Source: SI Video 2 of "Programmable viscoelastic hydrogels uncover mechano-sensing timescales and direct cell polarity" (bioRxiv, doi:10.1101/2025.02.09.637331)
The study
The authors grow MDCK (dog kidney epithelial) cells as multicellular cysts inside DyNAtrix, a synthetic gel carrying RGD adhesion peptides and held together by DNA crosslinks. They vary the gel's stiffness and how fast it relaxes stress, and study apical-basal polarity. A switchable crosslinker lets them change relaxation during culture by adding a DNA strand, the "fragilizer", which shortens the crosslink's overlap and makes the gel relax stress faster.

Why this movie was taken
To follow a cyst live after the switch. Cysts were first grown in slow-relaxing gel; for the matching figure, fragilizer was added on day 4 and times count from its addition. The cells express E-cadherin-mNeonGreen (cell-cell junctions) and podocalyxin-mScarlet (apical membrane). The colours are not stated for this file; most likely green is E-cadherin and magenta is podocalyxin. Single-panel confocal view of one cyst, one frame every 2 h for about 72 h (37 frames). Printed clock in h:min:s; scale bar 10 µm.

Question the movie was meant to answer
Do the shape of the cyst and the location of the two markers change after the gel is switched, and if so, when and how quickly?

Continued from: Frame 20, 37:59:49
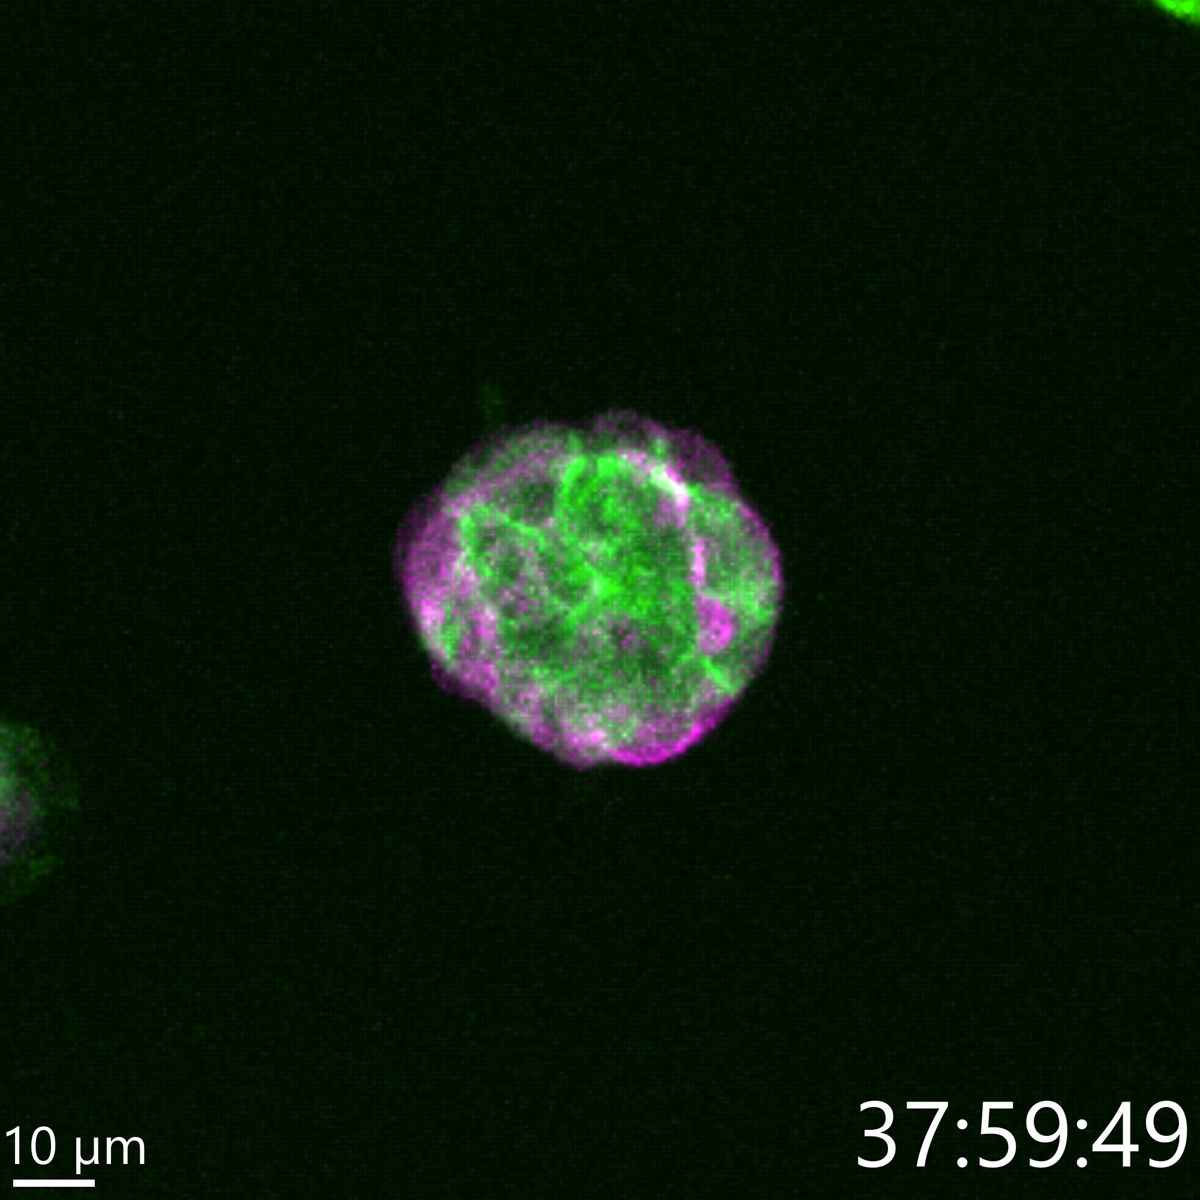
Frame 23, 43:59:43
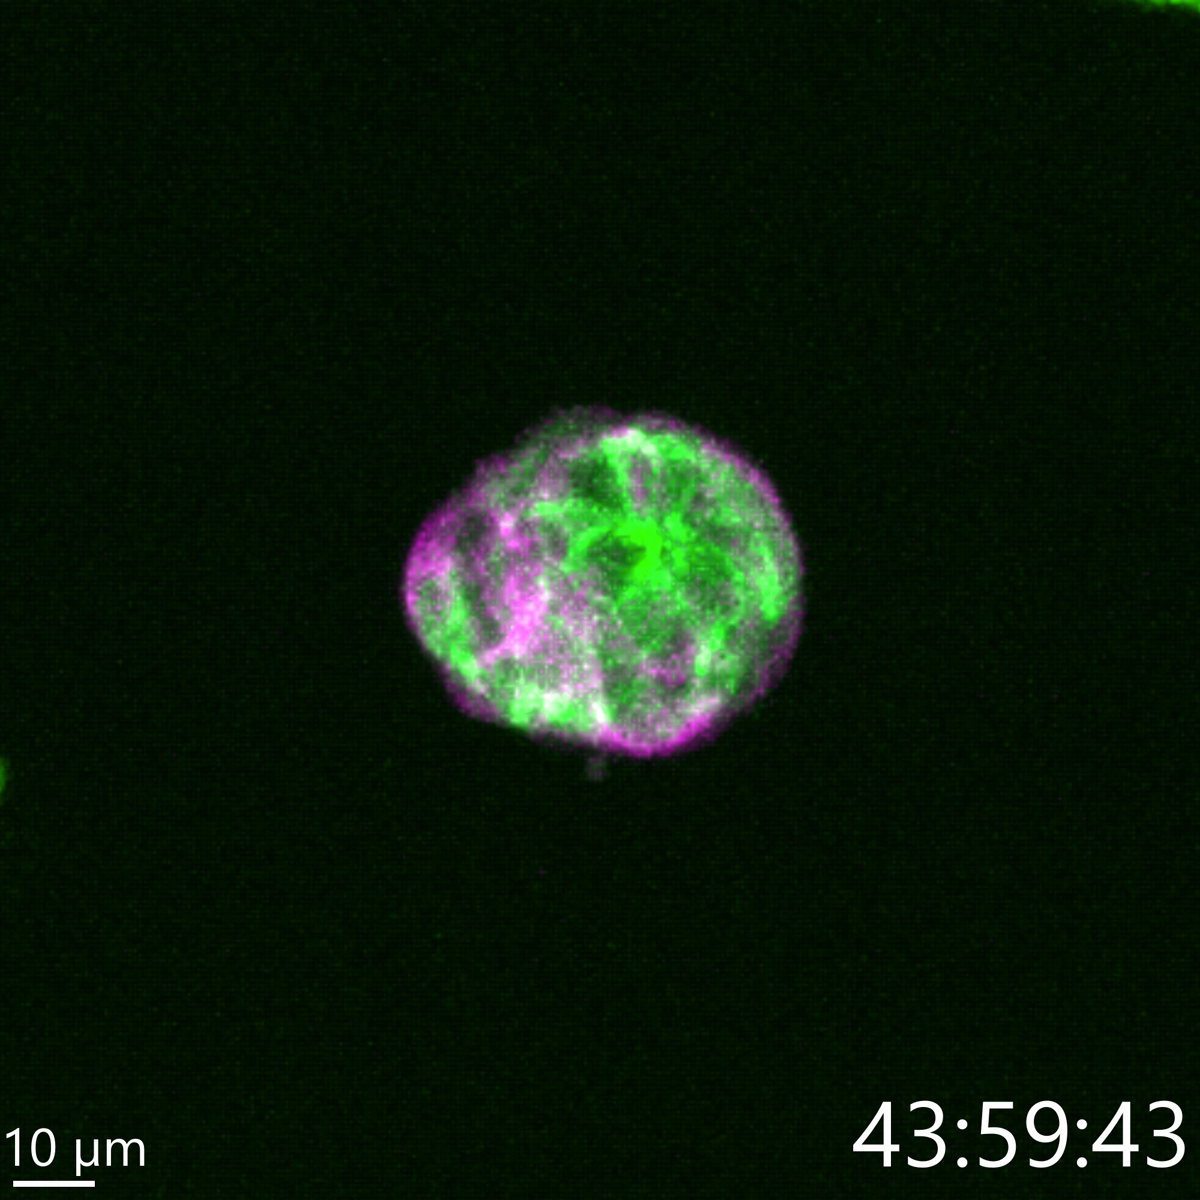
The inverted cyst is holding its outward apical polarity while its cells regroup around a new adhesive centre. Podocalyxin still lines most of the gel-facing rim, thin on one flank and thicker on the other. E-cadherin contacts at first outline separate rounded cells; by forty-two hours they gather at an off-centre focus, which is brighter by forty-four, with contacts radiating outward. Cells probably now press their non-apical ends together where the lumen once lay, though a contact seen face-on would also look bright. Across the whole section E-cadherin is about 45% brighter than at thirty hours, but podocalyxin has risen nearly as much, so this is not evidence of stronger adhesion alone.

The podocalyxin arc I described on one flank breaks up by forty hours and is largely gone by forty-two, so it was probably not a stable pocket. On the opposite side, a broad internal podocalyxin patch has formed by forty-four hours, separated from the rim by a signal-poor space. It could be a surface fold, a small lumen beside a cell, or slanted outer membrane. The cyst, about 49 by 43 µm, has hardly grown, and one side bulges as a lobe.

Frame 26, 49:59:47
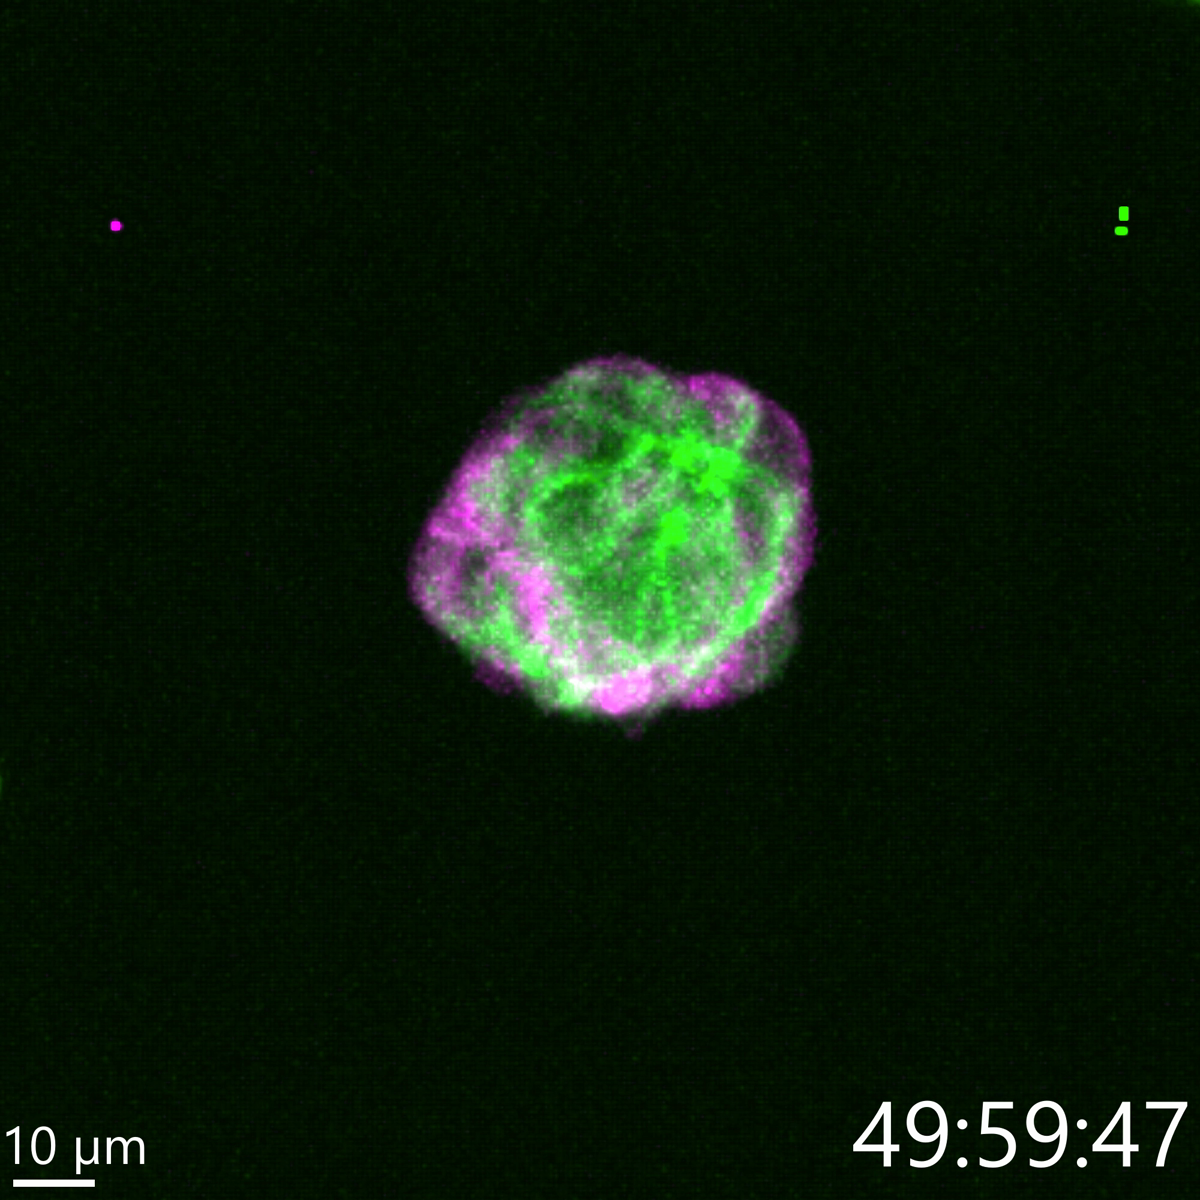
The inverted cyst is becoming more lobed, as its surface cells dome outward without spreading into the gel, apart from one thin tag a few micrometres long. At forty-six hours shallow notches already mark the outline, chiefly on one flank. By forty-eight, a podocalyxin-rich knob juts from that flank and a bulge rises on the opposite side; by fifty, the knob has broadened and shallow lobes sit at several places. Podocalyxin covers most of the lobes, so these are probably cells with free apical surfaces pushing into the yielding matrix, though blebbing, mitotic rounding or early extrusion could look similar.

E-cadherin arcs now run beneath several lobes around a cell-rich core, so the bulging cells probably remain attached. The single adhesive centre I proposed was not stable: it disperses by forty-six hours, and two foci follow, one central and one beneath a lobe. The internal podocalyxin patch divides, and one part appears at the rim by forty-eight hours, favouring a surface fold over a closed lumen. At about 50 by 44 µm, the cyst has changed shape with little net growth.

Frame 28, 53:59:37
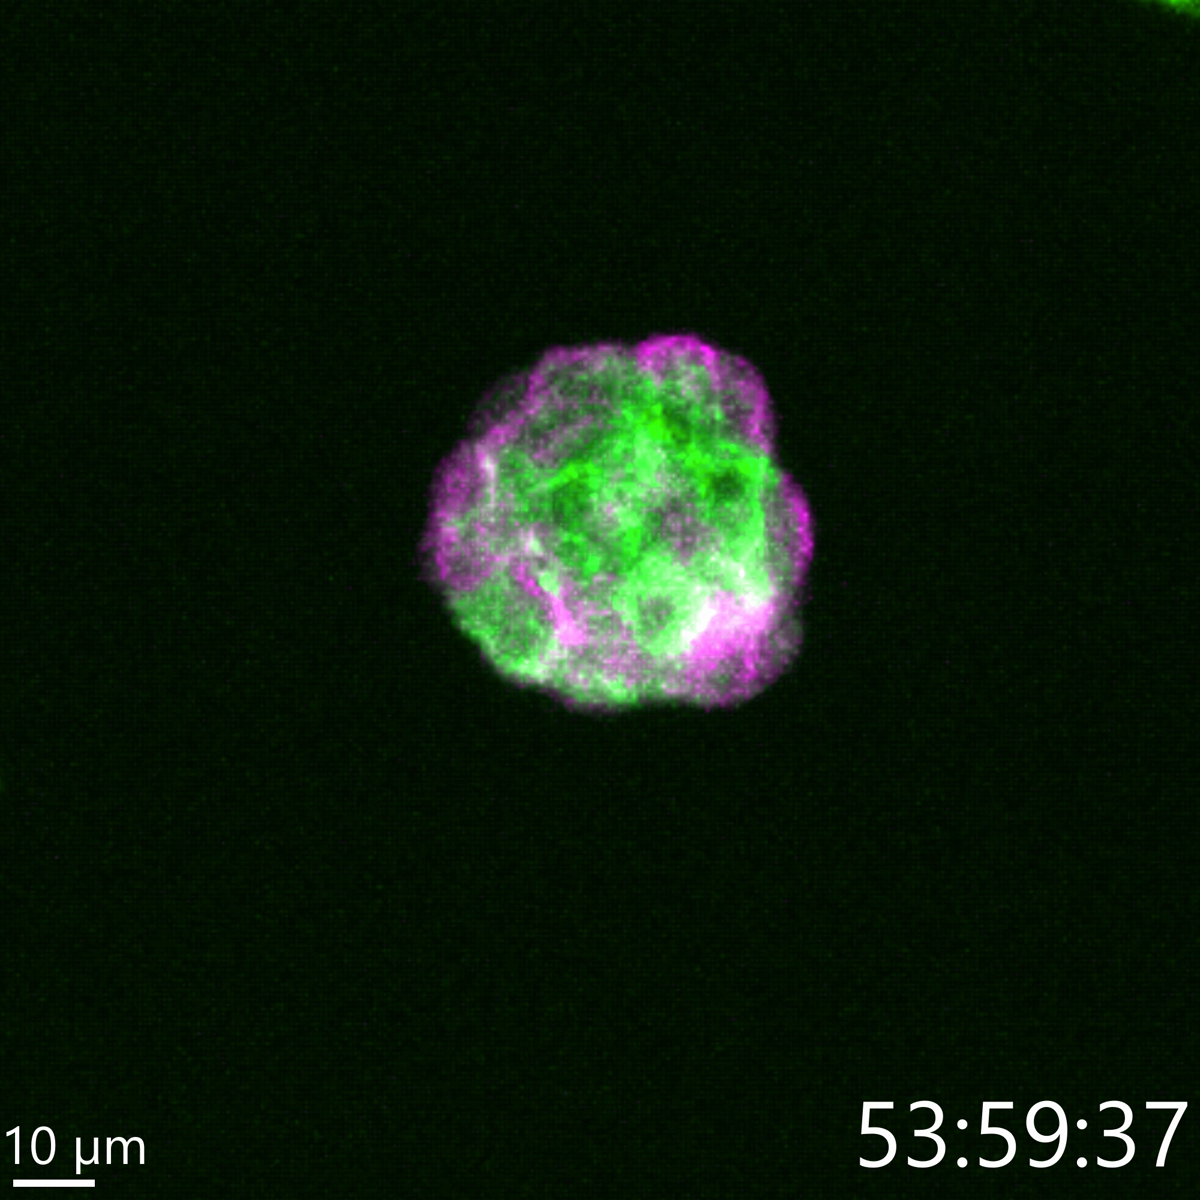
The inverted cyst is changing from a core with shallow domes into a cluster of distinct lobes, probably as its cells round up individually while staying attached. By fifty-two hours a deep notch separates one podocalyxin-rich knob from its neighbour. By fifty-four that knob is broader and less projecting, while clefts divide several other lobes. Cortical contraction in a more yielding gel could produce this, with no net growth needed: the cyst is about 47 by 46 µm. Rotation could change which lobes are in view.

E-cadherin arcs and bright foci give way to a mesh of smaller cell outlines, so the core is rearranging its contacts rather than clearly losing adhesion. Podocalyxin still caps most lobes, but one E-cadherin-rich cell has little on its gel-facing edge, so inversion is incomplete or locally variable. Beside that cell, an internal podocalyxin streak persists and narrows; it could be a cleft lined by apical membrane or a small lumen between cells.

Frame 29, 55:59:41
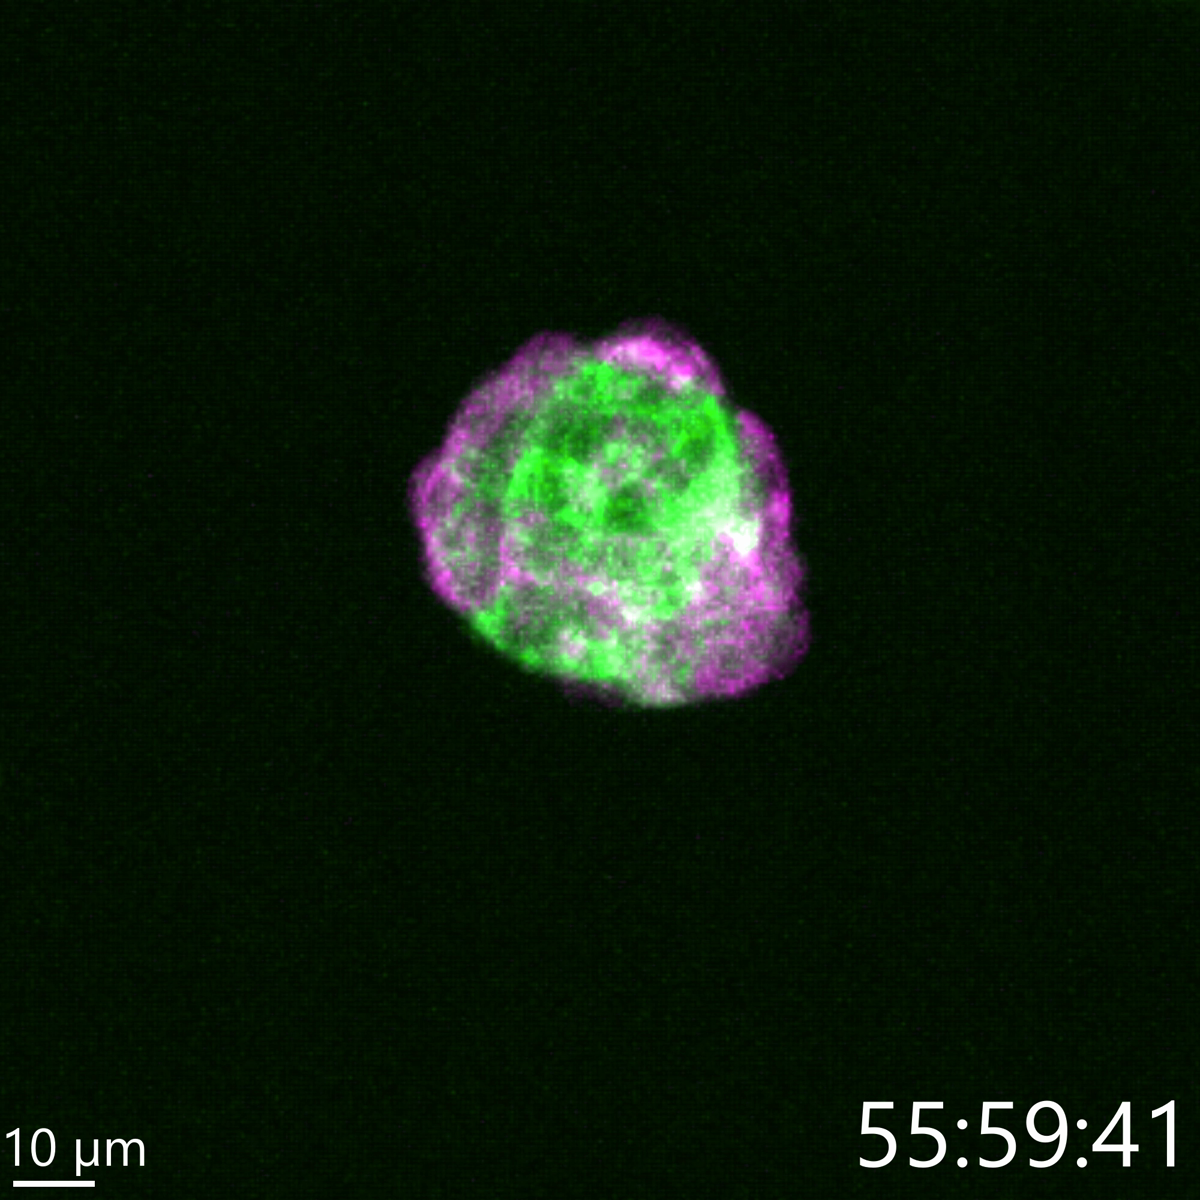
The inverted cyst is sorting into a compact, E-cadherin-rich core partly wrapped by podocalyxin-rich outer cells. E-cadherin's mesh has drawn together into a rounded mass with a sharp edge along one flank, where a cleft separates two podocalyxin-capped lobes. Core cells probably have contacts on all sides, whereas outer cells keep a free apical surface; stronger adhesion and cortical tension within the core could produce this layering, though rotation could also bring it into view.

Podocalyxin still lines most of the gel-facing edge, but the E-cadherin-edged gap persists and now looks longer and smoother, so that stretch may have kept or regained a basal-like surface. The internal podocalyxin streak beside it has broken into faint patches, which argues against a stable lumen there. The bright podocalyxin patch on the opposite flank has become a broad, diffuse lobe, perhaps slanted apical membrane or vesicles. The cyst spans about 49 by 48 µm, so its reshaping still involves little net growth.

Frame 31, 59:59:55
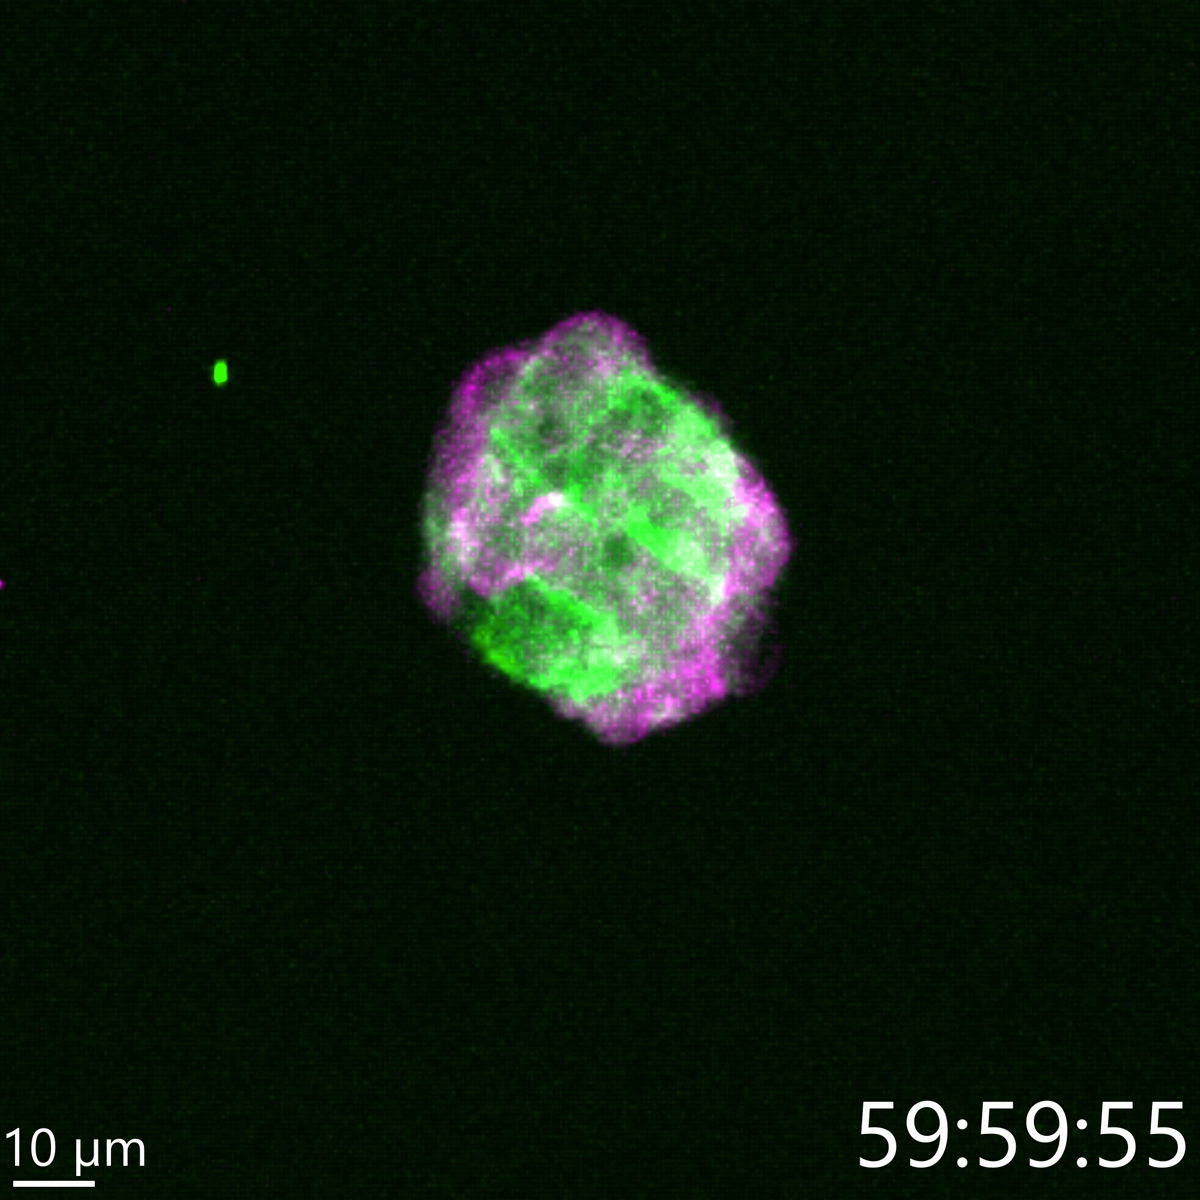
The inverted cyst has not kept the layered arrangement I proposed: its compact E-cadherin-rich core loosens within two hours as cells trade contacts. By fifty-eight hours E-cadherin runs in long lines between separate cell profiles, and by sixty it forms broad bands, probably slanted contact faces. Adhesion therefore persists while neighbours or the visible plane change. The outline lengthens to about 54 by 46 µm, which could be cell rearrangement or rotation rather than growth.

The podocalyxin-poor stretch is now the face of a sharply bounded, E-cadherin-rich cell or small group. Its persistence since fifty-four hours suggests cells that have not acquired, or have lost, an outer apical surface. E-cadherin also nears the rim on the opposite flank, where podocalyxin is thin, so inversion is uneven. Inside, a small podocalyxin ring in an outer cell at fifty-eight hours is gone by sixty, when a short bright streak lies near the centre; these may be vesicles or transient apical pockets. The broad diffuse lobe recedes, leaving a faint rounded outline, perhaps a bleb or detaching cell.

